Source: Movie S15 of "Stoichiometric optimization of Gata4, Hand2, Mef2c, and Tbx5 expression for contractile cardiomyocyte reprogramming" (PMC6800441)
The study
The authors use retroviruses to express the heart transcription factors Gata4 (G), Hand2 (H), Mef2c (M) and Tbx5 (T) in mouse embryonic fibroblasts. They vary the gene order in a single vector, which changes the relative protein levels, and test how this affects conversion into induced cardiomyocyte-like cells.

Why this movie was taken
It belongs to a set comparing cultures given M-G-T-H (all four genes in one vector), M-G-T plus a separate Hand2 vector, or M-G-T alone. This one shows wild-type mouse embryonic fibroblasts given M-G-T-H, at day 18 after transduction, in medium containing TGF-beta inhibitors. It is a single greyscale field through a 10X objective, apparently transmitted light (it looks like phase contrast, but this is not stated). No fluorescent marker is described. There are no labels, clock or scale bar; the real frame interval is not given, and many frames in the file are repeats.

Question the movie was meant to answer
Does any part of the culture move spontaneously, and if so where, how much and with what rhythm?

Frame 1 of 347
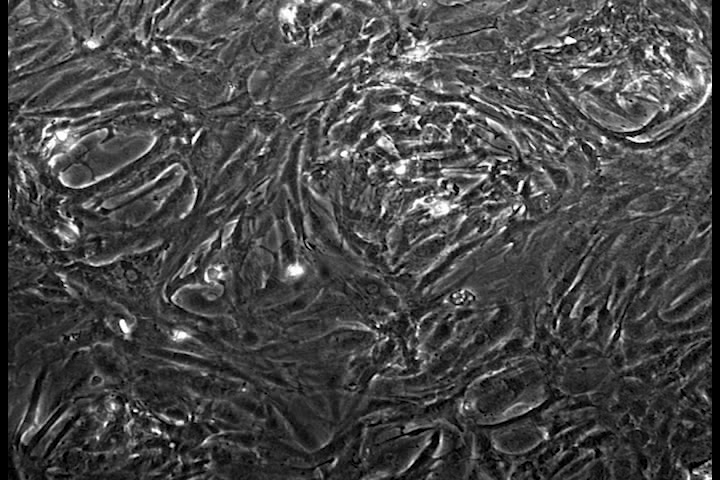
The culture is a confluent sheet of mouse embryonic fibroblasts, 18 days after a single vector gave them Mef2c, Gata4, Tbx5 and Hand2. In other reprogramming work, these factors together open heart-muscle genes and silence the fibroblast programme, while TGF-beta inhibitors hold back the pro-fibrotic state that competes with it and bring forward the first beats (PMC4579788). A converted cell that matures enough fires action potentials and admits calcium, which releases more from the sarcoplasmic reticulum and makes its sarcomeres shorten. Gap junctions can pass the excitation on, so neighbours contract together, and passive cells attached to them get tugged. The movie asks whether any patch does this unprompted, and with what rhythm.

In this frame the cells are crowded and unevenly organised. Spindle-shaped cells align in bundles that curve around a dense central mound, where overlapping, refractile cells suggest multilayering, while broad, thin cells spread between the bundles. A few very bright, rounded cells are probably loosely attached or dying, and one vesicle-filled cell below the mound looks stressed. Conversion is usually patchy, so this is probably a mixture of converted and unconverted cells, but shape cannot separate them without a marker. Nor can one still frame show contraction; it only gives starting positions, and some cells may already be caught partway through a beat.

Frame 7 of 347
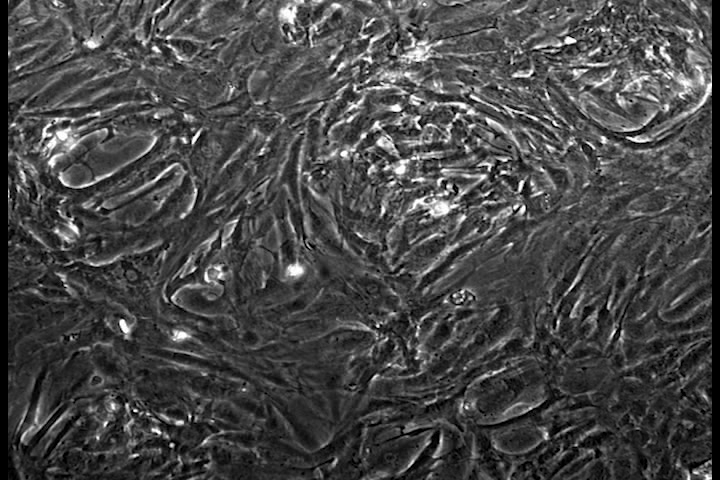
Two small patches twitch within these few frames, so part of the culture is contracting unprompted. On the mound's lower far flank, neighbouring points draw together by about 6% of the distance between them and spring back by frame 7. In a bright clump at one end of some smooth-edged, broad areas across the sheet, cells are also pulled together, by about 4%, and are only partly relaxed at frame 7. Meanwhile the mound's interior, displaced at the start, returns.

Pulling in from both sides and then recoiling is what a contractile cell does when its sarcomeres shorten and the stretched matrix and neighbours restore its length. Drift or a passing tug would carry both sides the same way. The likely trigger is a calcium rise in converted cells, though nothing here reports calcium. The vesicle-filled cell and most spindle and broad cells do not move, so each pull fades within a short distance, and the patches are not contracting as one sheet.

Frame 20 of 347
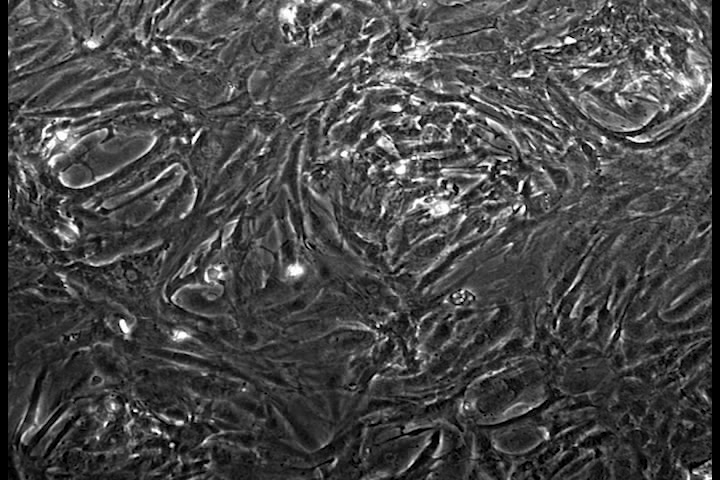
Several separate patches contract at nearly the same moment, around frames 16-19. A slender strand alongside the smooth-edged areas shortens by about 4%, its two ends moving toward each other. The mound's lower far flank tightens again, about 12 frames after its first twitch, and more weakly than before. Smaller movements occur in a dark, rough-textured patch beside the vesicle-filled cell, at the far side of the dense second cluster, and at the bright end of a lens-shaped cell well below the mound. The flank has let go by frame 20, while the strand and lens-shaped cell are still relaxing.

The patches are scattered across the sheet and most tissue between them is still. Converted cells are therefore probably firing as islands among fibroblasts that stay passive. Near-simultaneous beats could mean weak electrical coupling, but independent islands will also coincide by chance, and one coincidence cannot separate these. The flank's quick return with a smaller pull suggests incomplete recovery between beats, perhaps of its calcium store.

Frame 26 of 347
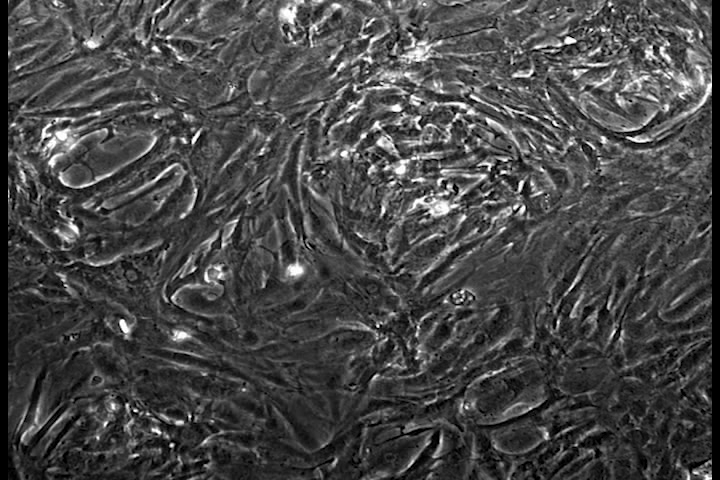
A cell inside the second cluster's curved border makes the largest movement so far. Its bright body starts to move at about frame 20, is pulled furthest toward the mound at frames 22-25, and has mostly returned by frame 26. The mound's lower edge, where it meets the broad, thin cells, tightens by about 5% at the same time and relaxes just as fast.

The border cell slides mainly one way, so it is probably either one end of a shortening cell or a neighbour being dragged; the frames cannot tell which. The mound's edge is clearer, because points on either side of it approach each other. Both movements reverse completely, which fits a brief calcium-driven contraction with elastic recoil better than crawling or lasting myofibroblast tension. The cluster's outer border and the cells bridging to the mound stay put, so the force is spent inside the cluster. The strand beside the smooth-edged areas completes its relaxation here.

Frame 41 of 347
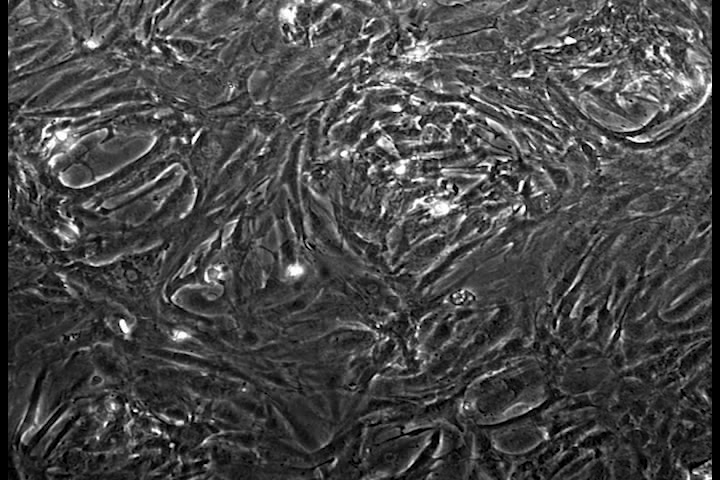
The border cell in the second cluster beats again. It moves toward the mound at frames 35-40 by somewhat less than before and is back by frame 41, about 13 frames after its first peak. The same cell moving along the same line and recovering each time is strong evidence of a repeated spontaneous contraction. Earlier in the stretch, the mound's interior shifts weakly over a wide area, as overlapping cells there probably pull on one another. The dark, rough-textured patch begins to draw in at the end.

The second pull lasts longer than the first, which could reflect slower calcium removal or two closely spaced firings, though sampling is coarse. The mound's far flank and the strand beside the smooth-edged areas make no strong beat while the border cell moves, so these islands do not share one pacemaker. No fibroblast edge advances and the bright, rounded cells do not drift. The interval is therefore probably short compared with crawling, which in other cultures takes tens of minutes to hours.

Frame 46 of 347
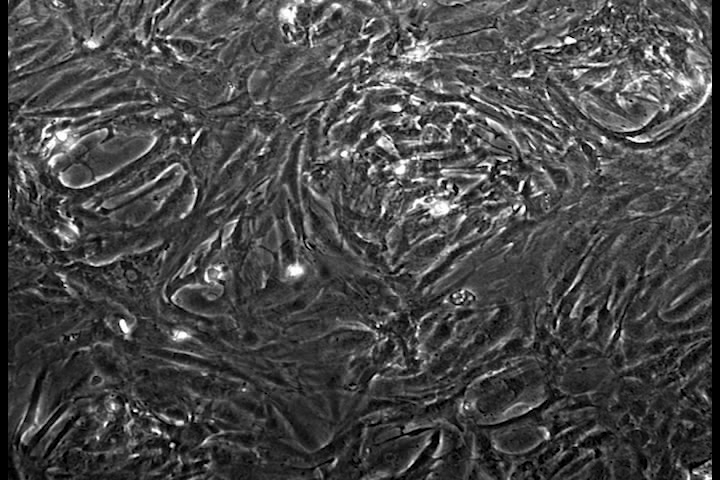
The mound twitches at two places at once. Around frame 44 its lower edge beside the broad cells tightens by about 5%, and its lower far flank draws in more weakly; the edge has relaxed by the end while the flank is still letting go. The lower edge last tightened about 21 frames earlier, so it is now repeating. Fine horizontal striping appears midway because that frame interleaves two successive images, and it is strongest where tissue moved between them.

Most converted cells probably release calcium briefly, shorten, and are pulled back by matrix and fibroblasts before the next image or two. The two ends of the mound may be coupled, since they move together here, but the flank was quiet when the edge last beat, so any link is unreliable. The dark, rough-textured patch is relaxing from its own contraction, and the lens-shaped cell below and the strand beside the smooth-edged areas are starting theirs. The vesicle-filled cell and the fibroblasts near it stay still.

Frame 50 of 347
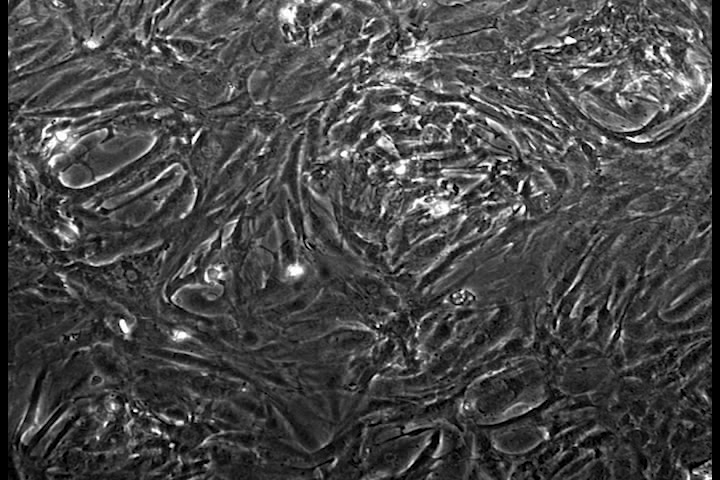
A new group of patches contracts as the mound's lower edge rests. The strand beside the smooth-edged areas begins to shorten at frames 46-49 and reaches about 4% at frame 50. The far side of the second cluster also peaks at frame 50, and the lens-shaped cell below the mound peaks slightly earlier. Inside the mound, cells low on the side facing the broad cells shift as well.

The strand and the far side of the second cluster previously moved together about 33 frames ago, and they now do so again although they lie on opposite sides of the sheet. A shared electrical signal would have to cross mostly quiet tissue, where fibroblasts can conduct only weakly in other cultures, so two islands with similar intrinsic rates are at least as likely. Each repeats its earlier direction of movement. That fits the same fixed contractile apparatus being switched on again, probably by calcium, rather than cells wandering or slowly tightening.

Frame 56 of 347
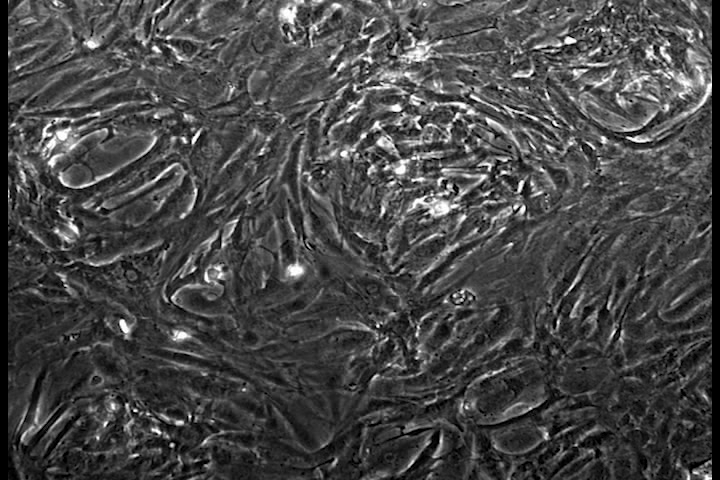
Contraction passes to the mound's interior, which moves over a wide area at frames 52-55 while the strand and the far side of the second cluster let go. The overlapping cells there shift together and in more than one direction, as expected if several contractile cells lie in the multilayer and drag their neighbours. The bright clump beside the smooth-edged areas also draws in again, closing by 3-4%, and is still contracted at frame 56.

The clump follows the neighbouring strand by only a few frames. Excitation could have crossed from one to the other, or the strand's pull could have helped trigger it, but the delay alone does not prove either. The slender cells bridging the mound and second cluster keep their positions, so the mound's force is absorbed within its own layers and by the curved bundles around it. This is the clearest sign that the mound contains more than one contractile patch, since its edge and flank are not the parts moving now.

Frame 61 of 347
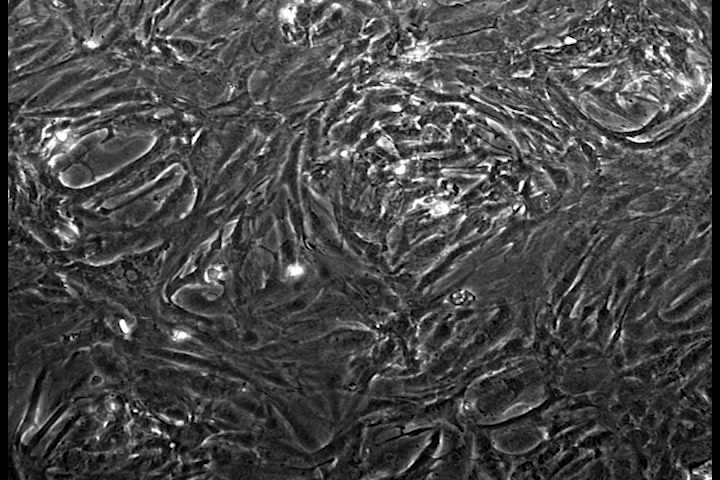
The contracted patches relax, and the sheet reaches one of its quietest moments by frame 61. The bright clump beside the smooth-edged areas opens out again, and the mound's interior cells slip back to their earlier places. The striping that returns midway, on a bright cell at the mound's edge and around the second cluster, comes from a frame that interleaves two successive images. It marks places that differ between them, here mostly cells on their way back.

Relaxation this complete suggests that the converted cells remove calcium from around their sarcomeres and that matrix, bundles and passive fibroblasts pull them back to length. A myofibroblast-like contraction would leave tension behind. Quiet across nearly all patches at once is probably chance alignment of their resting phases, since they have not been beating together. Only small movements continue inside the second cluster. The striping itself recurs with the video's field pattern, about every 15 frames, so its spacing is not a heart rhythm.

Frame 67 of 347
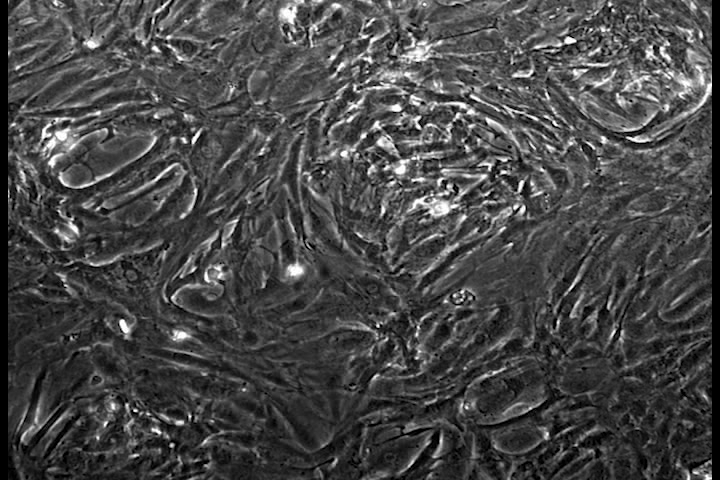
The mound's lower edge contracts for a third clear time, at frames 65-66, and more strongly than before: points on either side of it close by about 7% and have sprung back when the interval ends. Its three beats are each about 21 frames apart, the steadiest spacing in the mound so far. Such regularity fits a cell that brings itself back to threshold at a constant pace, through inward currents and calcium leaking from its stores, but voltage and calcium are not reported here.

The dark, rough-textured patch beside the vesicle-filled cell draws in at the same moment, as does part of the second cluster more weakly. These could be coupled, or merely in step for one beat. The vesicle-filled cell lies close to both moving patches and does not shift, so it is probably poorly attached to them or held by its own contacts. The border cell in the second cluster and the mound's far flank remain relaxed.

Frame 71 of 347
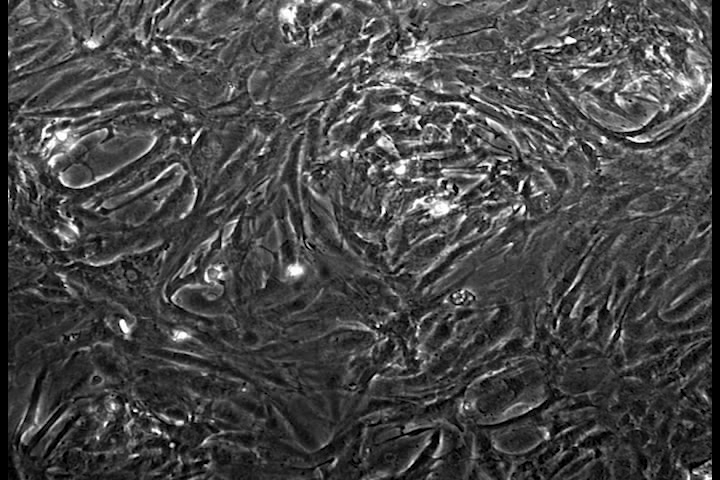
Two patches that have been quiet contract together at frame 71. The second cluster's border cell is pulled toward the mound once more, and the mound's lower far flank draws in by about 6%, with its two sides moving toward each other. The lens-shaped cell far below shifts too. Just before this, cells in the lower part of the mound near the broad cells move and begin to recover, while the mound's lower edge stays relaxed after its last beat.

The border cell has waited about 34 frames since its previous beat, much longer than the 13 frames before that one, so its rhythm is irregular. In heart cells generally, uneven pacemaker current, incomplete refilling of the calcium store or blocked spread from a neighbour can all vary the pause. The flank's beat alternates similarly between short and long gaps. The two coinciding now could suggest coupling, but the border cell's earlier beats came without a strong contraction of the flank.

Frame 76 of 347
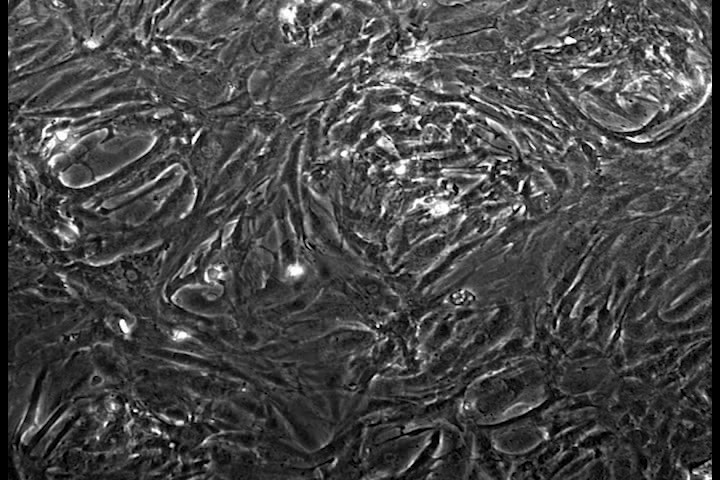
The contraction relaxes at different speeds in different patches. The mound's lower far flank has let go by frame 74, whereas the second cluster's border cell stays displaced until then and returns by frame 76. The mound's lower edge meanwhile squeezes in another beat, closing by about 5% at frames 74-75 and reopening at once. It comes only about 9 frames after the last, so the steady 21-frame spacing does not hold.

A prolonged pull at the border cell could mean slower calcium uptake, immature sarcomere relaxation or a softer attachment that recoils lazily. An early beat at the mound's edge could be an extra firing, or a response to a neighbouring patch that contracted just before it. Striping across the second cluster and mound marks this movement, because one frame interleaves two images; its regular return follows the video's field pattern, not the beat. The cluster's outer border and the bridging cells show no clear strain, so the pulls remain local.

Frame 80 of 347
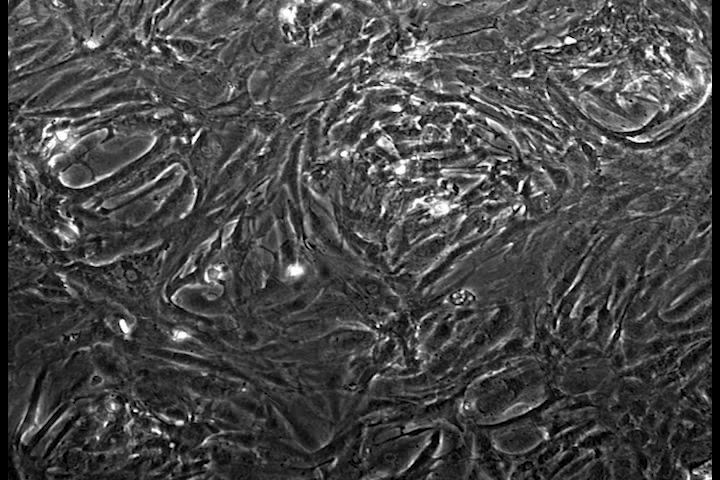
The sheet rests briefly and then starts a new set of contractions. Through frames 76-79 the second cluster's border cell, the mound's lower edge and its far flank are all back in place, and only the bright clump beside the smooth-edged areas is beginning to tighten. At frame 80 that clump has closed by about 3-4%, the dark, rough-textured patch beside the vesicle-filled cell draws inward from its surroundings, and cells inside the mound shift strongly.

These are different patches from those that beat a few frames earlier. Converted islands therefore seem to take turns without a common leader, each firing when its own membrane or calcium store is ready. The inward movement around the rough patch comes from several directions, as a contractile cell at its centre would produce. The fibroblasts farther out and the vesicle-filled cell stay still, which again shows how quickly the force dies away in the crowded sheet.

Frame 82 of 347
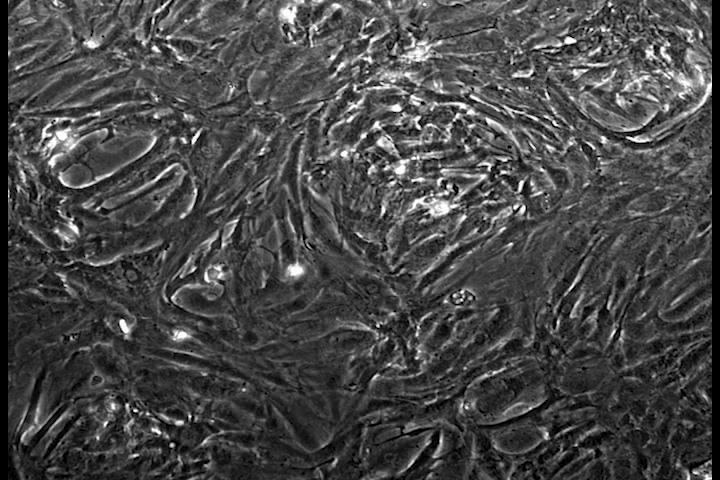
The contracted patches let go as others take over, all within this two-frame step. The mound's interior, the bright clump beside the smooth-edged areas and the dark, rough-textured patch mostly relax. At the same time the far side of the second cluster is pulled inward, and the outer end of the strand beside the clump moves toward its middle.

A complete swap over one new image shows how brief each twitch is compared with the pause between twitches, so sparse sampling can easily miss a peak. The clump and strand lie next to each other yet are in opposite phases here, with the clump relaxing as the strand pulls. Excitation may have passed between them with a delay, but the strand went first at their previous beats, so a fixed pathway is not supported. They are more likely neighbouring converted cells with their own rhythms, joined loosely enough that one can relax while the other shortens.

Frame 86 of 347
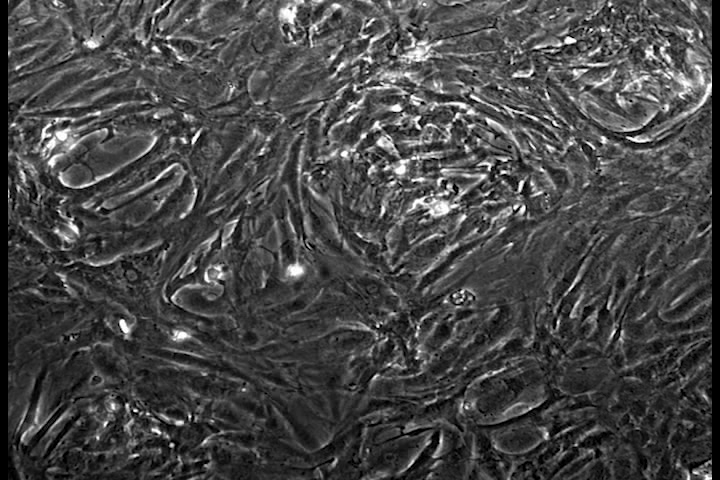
The far side of the second cluster is contracted and relaxes through this interval, as does the outer end of the strand beside the smooth-edged areas. Both last beat about 33 frames ago, and before that another 33 frames earlier, so two patches on opposite sides of the sheet have now kept the same pace for three beats. The strand's inner end moves less this time, so its shortening is weaker or comes from a different part of the cell.

A matched pace over that distance is striking. Coupled tissue could synchronise them, yet the cells between are mostly still, and similar intrinsic rates could hold them in step for three beats. The broad, smooth-edged areas themselves barely change, which suggests that they are passive and that the contractile cells are the slender ones alongside. The second cluster's border cell makes only a small, partial movement, so even within one cluster the cells are not all firing together.

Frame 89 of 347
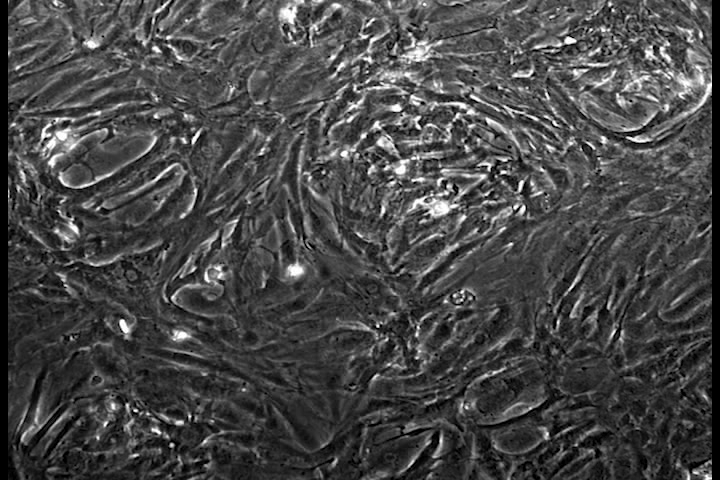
The second cluster's far side and the strand beside the smooth-edged areas finish relaxing, and most of the sheet is at rest by frame 89. One part of the mound's far side moves weakly at frames 86-87 and recovers, and small shifts remain at the mound's lower edge and inside the second cluster. The faint striping on the second cluster's far side fits cells still returning between the two images that share that frame.

This is the slack phase of the two matched patches, and it takes longer than the abrupt release seen in the mound's flank. Calcium is probably being cleared while matrix and neighbouring cells stretch the sarcomeres back. The slow return could also reflect cells that are tied more firmly to their surroundings. The bridging cells and the cluster's curved border do not move during this recovery, so the recoil, like the pull, is confined to a small area.

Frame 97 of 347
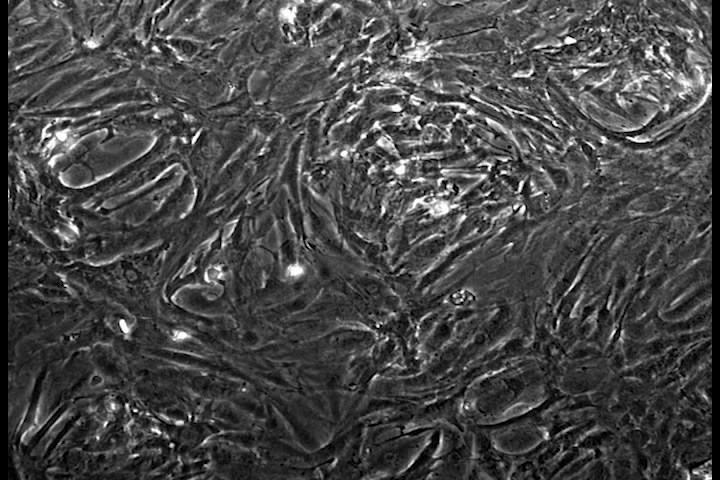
The mound's lower edge beats again during this quieter stretch, closing by about 4-5% at frames 92-93 and slightly overshooting its resting position as it reopens. It last contracted about 18 frames before, compared with gaps of about 21 and then 9, so this patch fires repeatedly but not evenly. The lens-shaped cell far below moves weakly with it. By frame 97 the dark, rough-textured patch beside the vesicle-filled cell is beginning another small contraction.

A slight overshoot is what stretched matrix and neighbours would produce when active force ends suddenly. Uneven gaps are common in immature heart cells, where pacemaker currents and calcium stores are not yet well matched, although missed beats between images could also create them. The far flank, the second cluster's border cell and the strand beside the smooth-edged areas rest throughout, so a pause in one island does not stop another from firing.

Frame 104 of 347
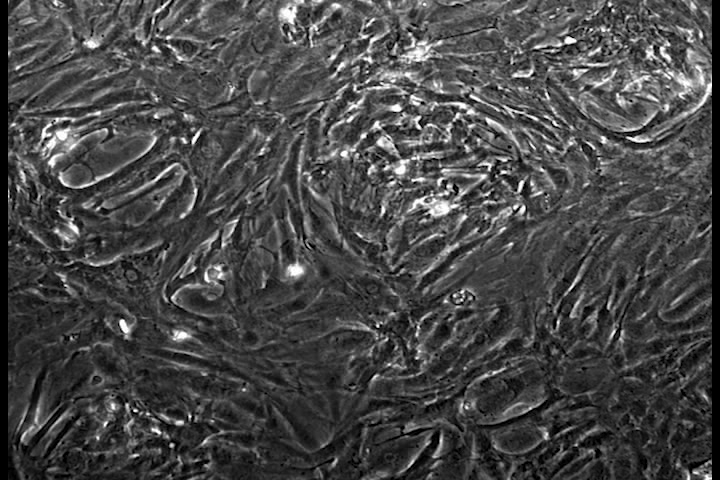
The mound's lower far flank contracts at frames 101-102, closing by about 6%, and releases by frame 104 as other patches take over. The strand beside the smooth-edged areas is by then shortening by about 3%, the mound's lower edge tightens, and cells in the lower part of the mound shift. The flank's last strong beat was about 30 frames earlier. At the start, the dark, rough-textured patch completes its own small contraction.

The flank's two sides again move toward each other along the same line as before, so the same contractile cells are probably being activated each time. The strand has come in early, about 21 frames after its last beat instead of 33, and this time the second cluster's far side barely joins it. That weakens the idea that those two distant patches share one signal. The faint striping just before the end appears at several of these sites because that frame holds two images on either side of the movement.

